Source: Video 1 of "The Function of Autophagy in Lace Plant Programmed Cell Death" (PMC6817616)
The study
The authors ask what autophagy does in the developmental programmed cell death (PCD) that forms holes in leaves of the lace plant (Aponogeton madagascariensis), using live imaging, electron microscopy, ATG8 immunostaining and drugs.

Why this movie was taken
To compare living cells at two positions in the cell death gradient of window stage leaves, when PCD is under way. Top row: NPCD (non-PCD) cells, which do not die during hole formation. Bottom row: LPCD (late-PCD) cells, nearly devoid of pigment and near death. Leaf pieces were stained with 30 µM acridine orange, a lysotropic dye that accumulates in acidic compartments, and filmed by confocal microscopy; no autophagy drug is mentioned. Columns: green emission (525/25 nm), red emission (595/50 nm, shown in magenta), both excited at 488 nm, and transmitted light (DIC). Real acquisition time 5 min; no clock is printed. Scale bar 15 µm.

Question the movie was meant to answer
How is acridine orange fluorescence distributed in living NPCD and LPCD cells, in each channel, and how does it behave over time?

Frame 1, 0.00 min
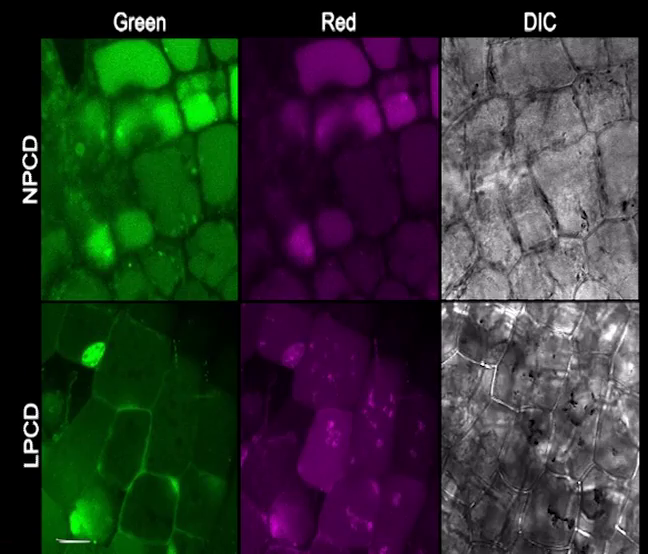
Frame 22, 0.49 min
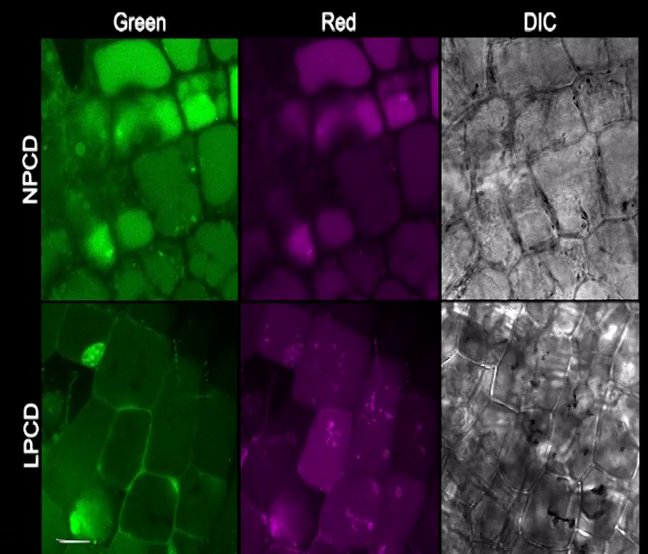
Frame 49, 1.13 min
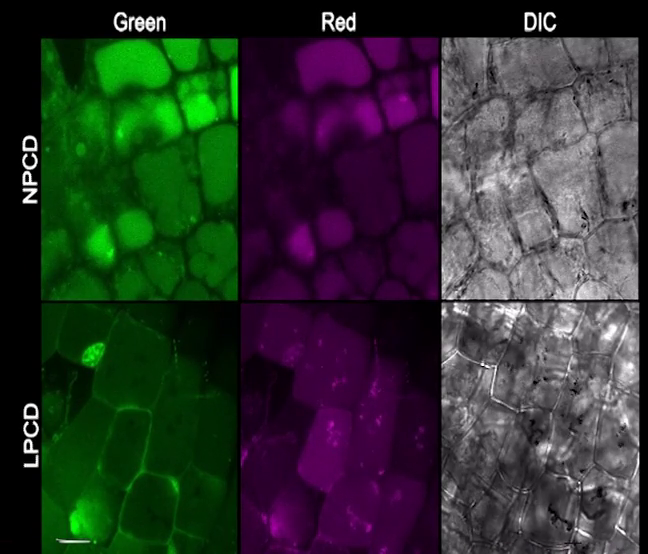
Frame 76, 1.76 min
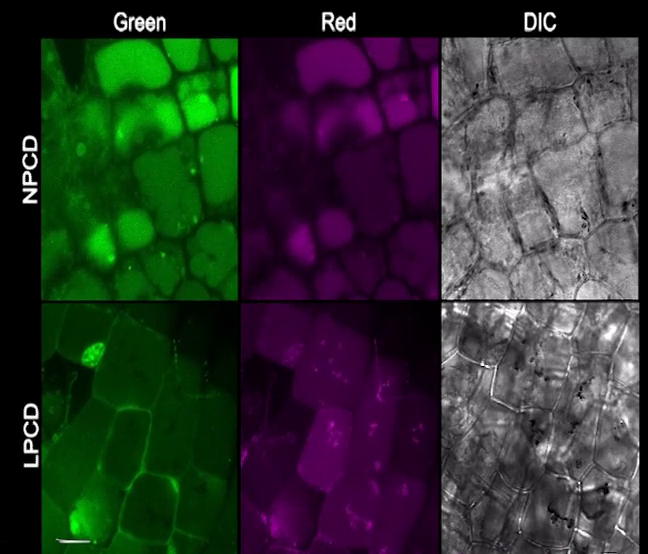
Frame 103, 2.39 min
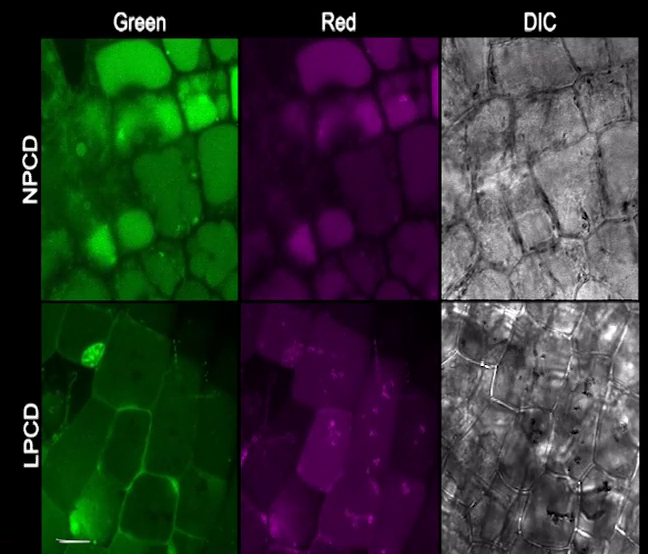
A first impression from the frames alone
One near-death cell slowly moves dye from its bright core into its dark margin over minutes, without abrupt collapse. Seen: the core dims in both channels while the once-dark margin brightens in green (about 29% loss and about half gain in the notes). Most of the change comes in the first 3 min and then slows. After 1.13 min whole-cell green is nearly constant, so this is mainly redistribution and not bleaching. Established: a small free dye should mix across 10-20 µm of fluid in seconds, and published lace plant tonoplast loss is described as rupture. Inference: a minutes-long transfer implies a rate-limiting barrier or binding. It could be a slowly leaking tonoplast before rupture, a swelling vacuole, or a shrunken protoplast re-expanding. A graded permeability phase would differ from all-or-none collapse. Only one cell shows it, and slow movement in depth is not excluded.

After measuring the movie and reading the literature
Dye slowly leaves one dying cell's bright core
In one cell of a dying leaf region, acridine orange dye shifts over about five minutes from a bright rounded core into a dark gap beside the cell wall, but the movie cannot show whether the cause is a leaky membrane, slow release of bound dye, damage by the imaging light, or movement in depth.

What could not be tested comes first. There is no membrane marker, z-stack, viability dye or unlit control, so the cause of this event is unknown. It occurs in one cell. None of 12 other sampled late-PCD sites gains comparably, and a second shrunken-looking cell body in the same field fades without filling its dark surround.

What is seen is sound. A rounded, very bright body sits against the left wall of its cell, with a dark gap on the other side. The core loses 28% of its green and 42% of its red. The gap gains 46% in green, and gains 21% in red after an initial dip. About 5 of its green counts belong to a general rise seen at 9 of 12 other sites; red falls at all 12. The field neither drifts nor loses focus. Filling begins after about half a minute, is steady to 3 min and then slows. After 1.1 min the gap recovers roughly half to 70% of what the body loses in this slice; early loss includes bleaching.

The barrier reading cannot be confirmed. Simulated slow diffusion, as bound dye would show, fits as well as diffusion with an edge barrier, and neither matches the observed timing. Filling without delay by distance is predicted by both. The body fades with nearly constant shape, which would also suit a mixed compartment of uneven thickness. Swelling is less likely because no bright edge clearly travels outward, although two scan rows are ambiguous. Movement of the body in depth is not excluded.

A reasonable working account is a dying or newly dead cell, its contents drawn away from the wall, losing dye into the space beside them. Retraction is established in this plant, and the source paper's Figure 7C shows a dead cell with a condensed body. That our gap lies outside the protoplast is inference. The laser may be the trigger, since this dye relocates and becomes toxic under blue light in cancer cells.

The source paper's Figure 4 includes this cell, unmarked. Its acridine orange text concerns puncta and aggregates. Gradual dye loss through a partly permeable membrane was already proposed for dying rice cells. What remains new is a five-minute time course from a single lace plant cell.

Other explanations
1) Light plus dye drives the release (about 0.4, overlapping as a trigger): for, filling starts after imaging begins, red falls at 12 of 12 sites and green rises at 9 of 12, and the dye relocates and is toxic under blue light in cancer cells. Against, 1 cell only fills; no unlit control. 2) Leak from a vacuole through a failing tonoplast (about 0.15): for, edge fades in place on row 520, one-shape fading. Against, the core does not look like the evenly filled neighbouring vacuoles; no marker. 3) Swelling or re-expansion (about 0.12): against, no bright edge moving outward at constant height and no DIC change; for, on rows 495 and 525 the steepest edge jumps from 105-111 to 117-119, though this can be the wall edge taking over. 4) The cell body alone moving in depth (about 0.12): rest of the field stays in focus, but a single slice cannot exclude it. 5) Bleaching, colour change or display alone: rejected for the margin, because its red and green both rise after 0.5 min while red elsewhere falls or is flat.

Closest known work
All read as passages. Nearest: PMC4802709 (opened): dying rice cells; the authors speculate that a partly permeable plasma membrane gradually lets fluorescein out. Same idea; differs in plant, cause of death and dye. Left as new: a five-minute time course for one lace plant cell. PMC3466136 (opened): lace plant, tonoplast rupture to plasma membrane collapse about 20 min; raises an earlier permeability change as possible; no dye leakage in the passages. PMC4302576 (opened): plasma membrane retraction in lace plant death; no dye kinetics in the passages. PMC5658329 (opened): acridine orange relocation and toxicity under blue light; same dye, animal cells. PMC6963288 (opened): acridine orange in onion vacuoles, no dying cells. PMC10459729 (abstract only): acridine orange as a lysosome leakage assay.

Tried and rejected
Drift, focus, saturation and bleaching as the source of margin gain. Repeat in a second shrunken body: absent. Distance delay as evidence for a leaky compartment: withdrawn, since simulated diffusion also gives little delay. Barrier versus slow diffusion: undecided, neither matches the timing. 'Mixed both sides' rejection: withdrawn, it assumed even thickness. My first draft said all LPCD cells gain green; 9 of 12 do. Ten-search limit: 8 used on titles and abstracts of open papers only, no matching report seen.

